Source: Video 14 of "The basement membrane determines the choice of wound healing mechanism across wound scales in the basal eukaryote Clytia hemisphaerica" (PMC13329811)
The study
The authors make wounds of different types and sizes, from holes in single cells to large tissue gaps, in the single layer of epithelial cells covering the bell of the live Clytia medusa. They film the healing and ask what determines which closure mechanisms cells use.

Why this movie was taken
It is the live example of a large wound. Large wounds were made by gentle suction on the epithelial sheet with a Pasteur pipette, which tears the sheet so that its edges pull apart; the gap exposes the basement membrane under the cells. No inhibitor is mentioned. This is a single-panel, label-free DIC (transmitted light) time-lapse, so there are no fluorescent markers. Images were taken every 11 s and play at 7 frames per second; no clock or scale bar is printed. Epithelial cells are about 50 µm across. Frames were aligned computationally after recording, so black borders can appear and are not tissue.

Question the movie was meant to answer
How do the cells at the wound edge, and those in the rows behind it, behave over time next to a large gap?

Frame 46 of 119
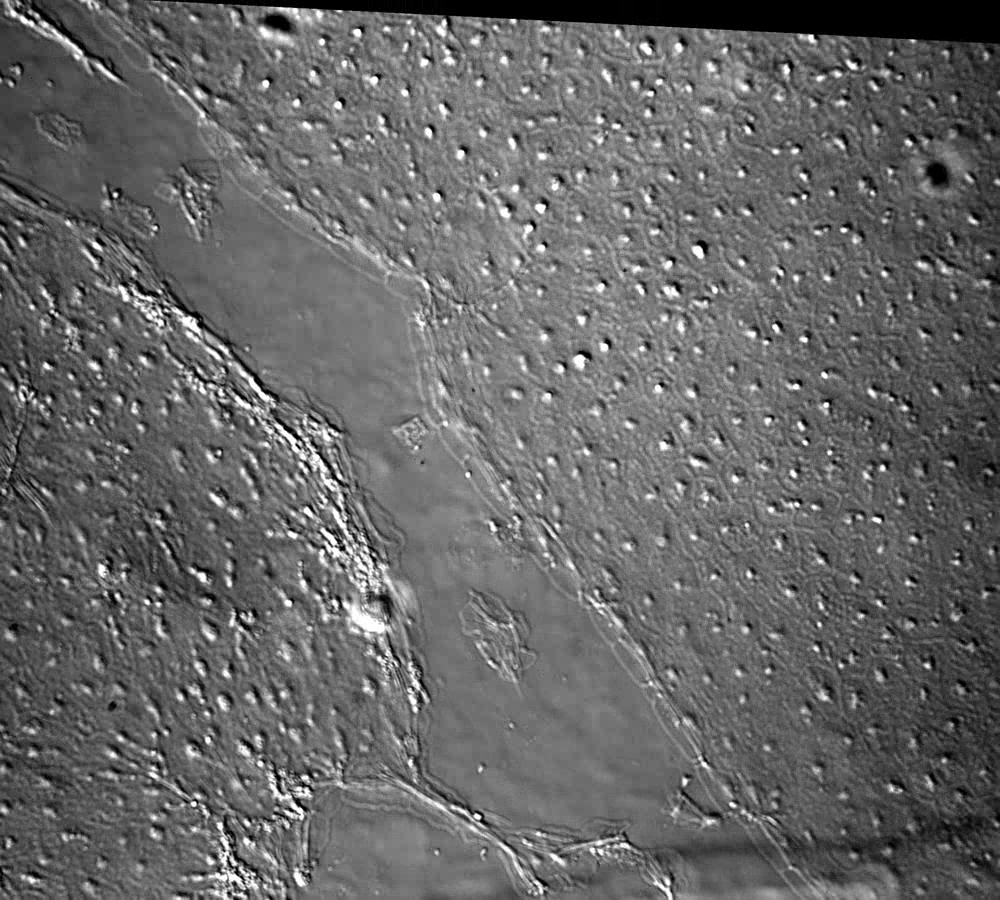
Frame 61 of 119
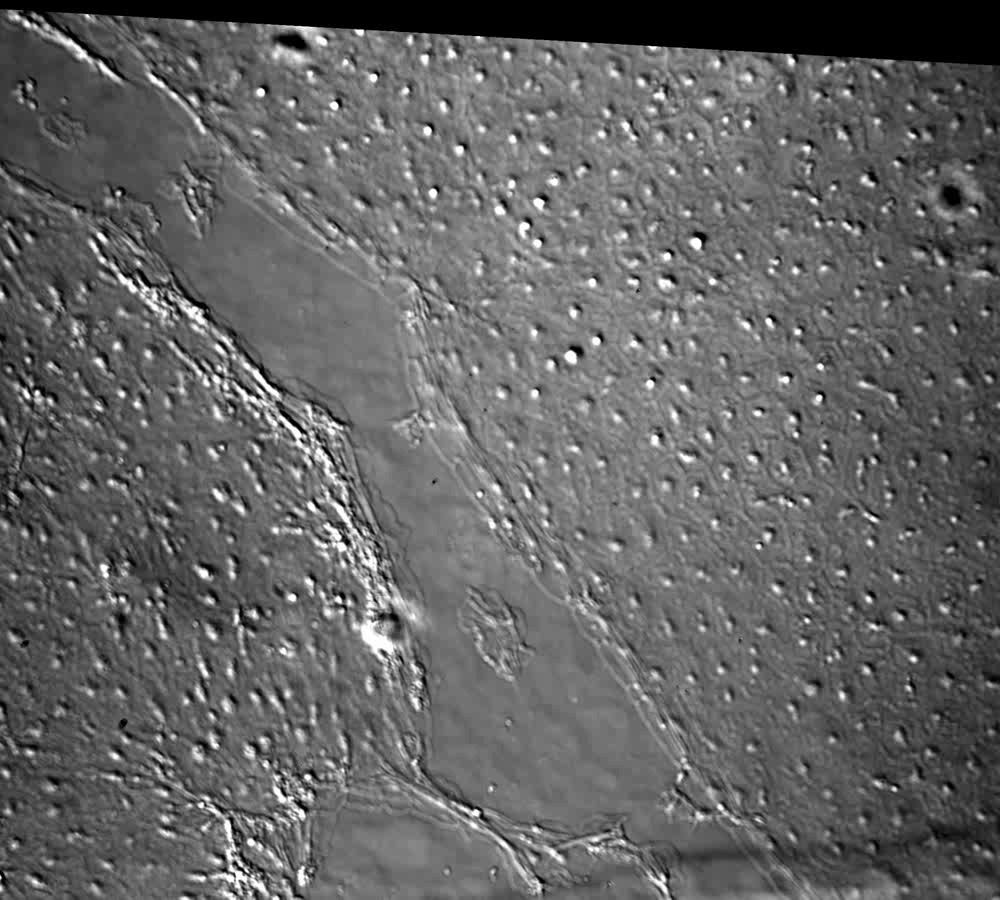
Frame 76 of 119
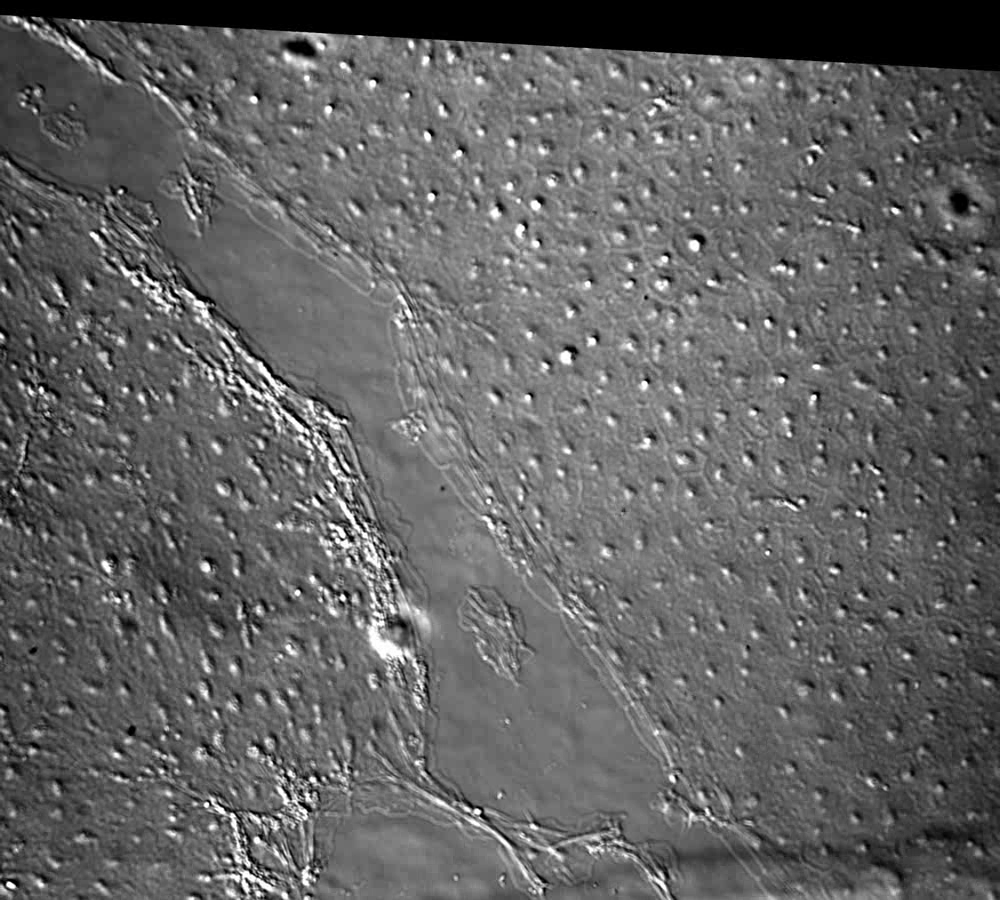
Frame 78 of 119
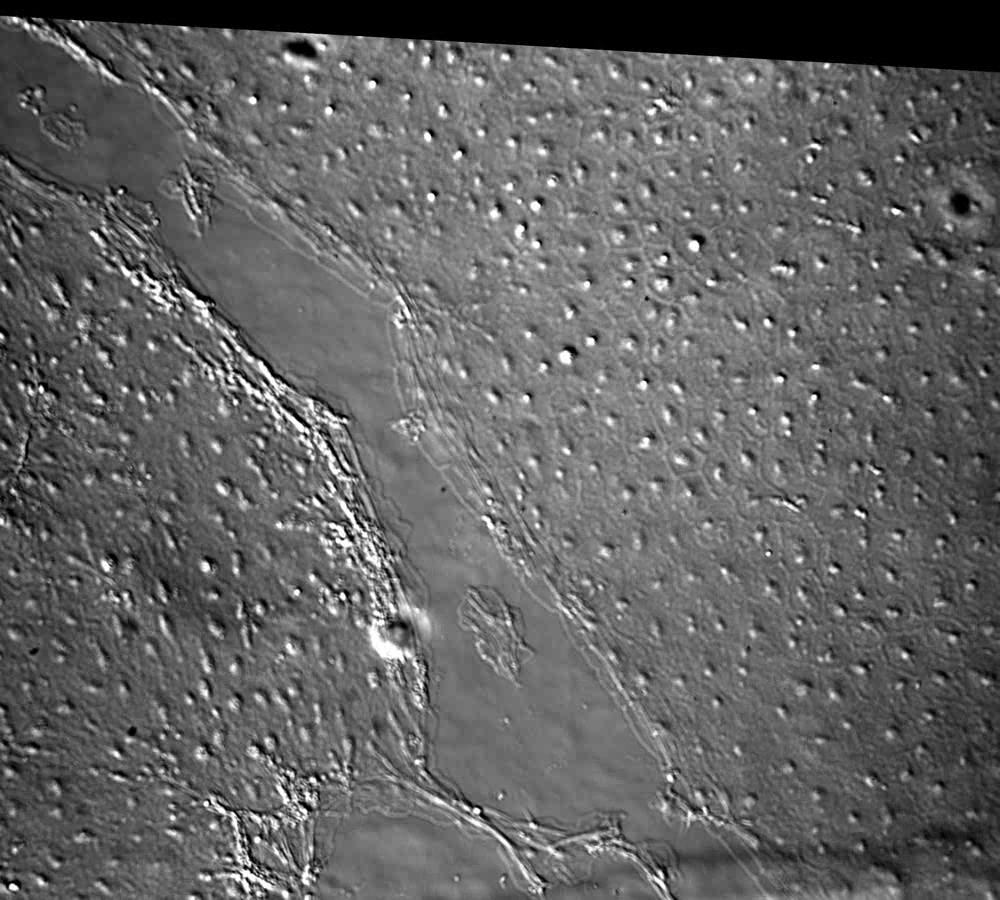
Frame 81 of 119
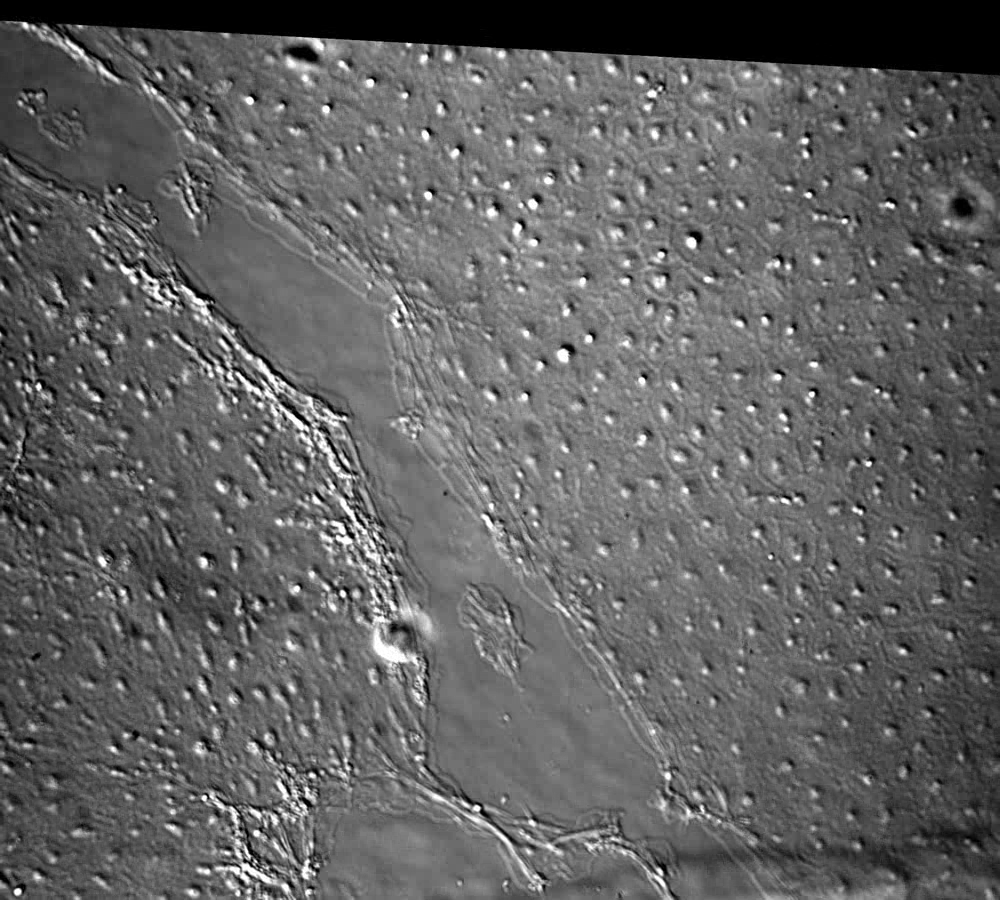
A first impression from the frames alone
Nested curved lines parallel to the edge: probable lamellae of submarginal cells beneath their neighbours. The frames show faint lines parallel to the front that multiply behind the true marginal fringe. Several are about one cell long and scalloped like the marginal lamellae. They build up while refractile spots there keep or increase their spacing toward the gap, so compression folds are a poor explanation. Earlier Clytia work proposed cryptic lamellipodia in submarginal rows from actin at cell edges. If these are such lamellae, several rows generate traction next to a large gap instead of being towed. DIC cannot show which layer the lines lie in, and a focus change sharpens them late.

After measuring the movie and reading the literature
Lines behind a jellyfish wound are probably wrinkles
Fine lines running along the edge of a healing jellyfish skin wound are real, but in the two edge cells where they could be counted several lie inside one cell, which fits wrinkles or fibres better than hidden feet of the cells behind.

When the jellyfish epithelium is torn, the edge cells put out a thin fringe onto the bare basement membrane and the sheet follows. The first reader saw nested lines behind that fringe and proposed hidden lamellae of cells in rows further back. The decisive tests, optical sections, actin labelling and inhibition, cannot be run on this film, and my attempt to see whether a line advances relative to its own cell failed. What follows separates what is seen from what is inferred.

Seen: the lines are real. They form a band behind the smoother margin and raise the directional signal above far tissue. They persist through alignment and focus jumps, and sharpen at the margin while the far field blurs. They recur at the one other large wound, S15. They are there by frames 20-33, before the stated start. Peaks over about the same tissue rise only from 8.7 to 9.9 between frames 48 and 119; single-ridge tracking found fewer origins than final lines, which disagrees, though tracks probably merged. The visible change is a packed rim opening and its lines fanning out.

The reader's argument against compression holds. The front moves about 30 px, spots in the next 120 px about 20 px, and spots 230-310 px back 6 px. The tissue behind the rim moves almost as a block, and the rim is stretched.

Still, the lines do not look like one lamella per follower row. In 1 of the 2 marginal cells in the close-up, closed by transverse junctions and its own fringe, there are about four nested lines; the other shows few. One cell in S15 holds about five. The lines gather at a clump at the notch. In one S9 protrusion similar striations stretch between two pinch points, and purse-string closure in S12 makes radial wrinkles, so this epithelium does wrinkle.

Inferred, at about 55%: most lines are pleats, tension wrinkles or fibres in retracted edge cells, drawn out as these re-spread; some may be cell borders. Against this, strain along the edge is only +0.016, and two counted cells are few.

The lamella idea is already in the source paper. Fixed actin images show protrusions on submarginal fronts that 'resemble cryptic lamellipodia', and the authors could not demonstrate that these extend beneath the cell in front. An earlier Clytia paper raised the same possibility. The film does not resolve it. Deeper scalloped lines could still be lamellae; I give 15%.

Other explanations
1. Lamellae of submarginal cells under their neighbours (the reader's idea), about 15% as the main cause. For: actin-rich protrusions on submarginal fronts in fixed tissue at 30 min (Fig 6F); the sheet behind the rim moves without stretch, which is compatible with followers that crawl but also with towing. Against: several lines inside each of the 2 marginal cells counted, convergence on a clump, lines present by frames 20-33. Deeper scalloped lines were not assigned to cells and could still be lamellae.
2. Ordinary cell borders, elongated or overlapping, and the known marginal actin cable, about 23%. For: a line runs along the base of the fringe where the cable is expected; deeper lines meet transverse borders. Against: several lines per cell in the 2 cells counted.
3. Compression folds from follower cells piling up, about 5%. For: the rejected loose track (-0.13). Against: strict track near zero and stretched rim.
4. Focus or alignment artefact, about 2%. Against: checks, and recurrence in S15.

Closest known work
Nearest: PMC13329811 (opened), same animal and wound type; fixed-tissue submarginal protrusions 'resembling cryptic lamellipodia'. What is left as new is only the live DIC description of the line band, without an identity. PMC10620158 (opened, passages): in small Clytia wounds actin accumulates at submarginal edges 3-4 cells back; cryptic lamellipodia are proposed, not shown. PMC5735930 (opened, passages): Clytia DIC wound closure by crawling and purse string; it cites Farooqui and Fenteany, whose title reports cryptic lamellipodia in multiple rows behind a wound edge and which I did not find in PMC. PMC8784505 (search abstract only): cryptic lamellipodia in MDCK cells. PMC4309897 (search abstract only): actomyosin tension along a gap edge, not the same structure.

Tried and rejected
Ridge counts along normals: far-field texture gives as many peaks. Gap segmentation by local variance failed. First spot track suggested 0.13 normal compression but mixed in stuck debris; replaced by round-trip-checked strong spots. Following single ridges back to frame 48 gave fewer origins than lines and mistracked the front in one window; no claim is made on whether a line advances relative to its own cell. The rough left margin was not analysed. S10's flanking lines were seen only in a coarse view and carry little weight. Lines per cell were counted by eye in 2 cells, not surveyed.

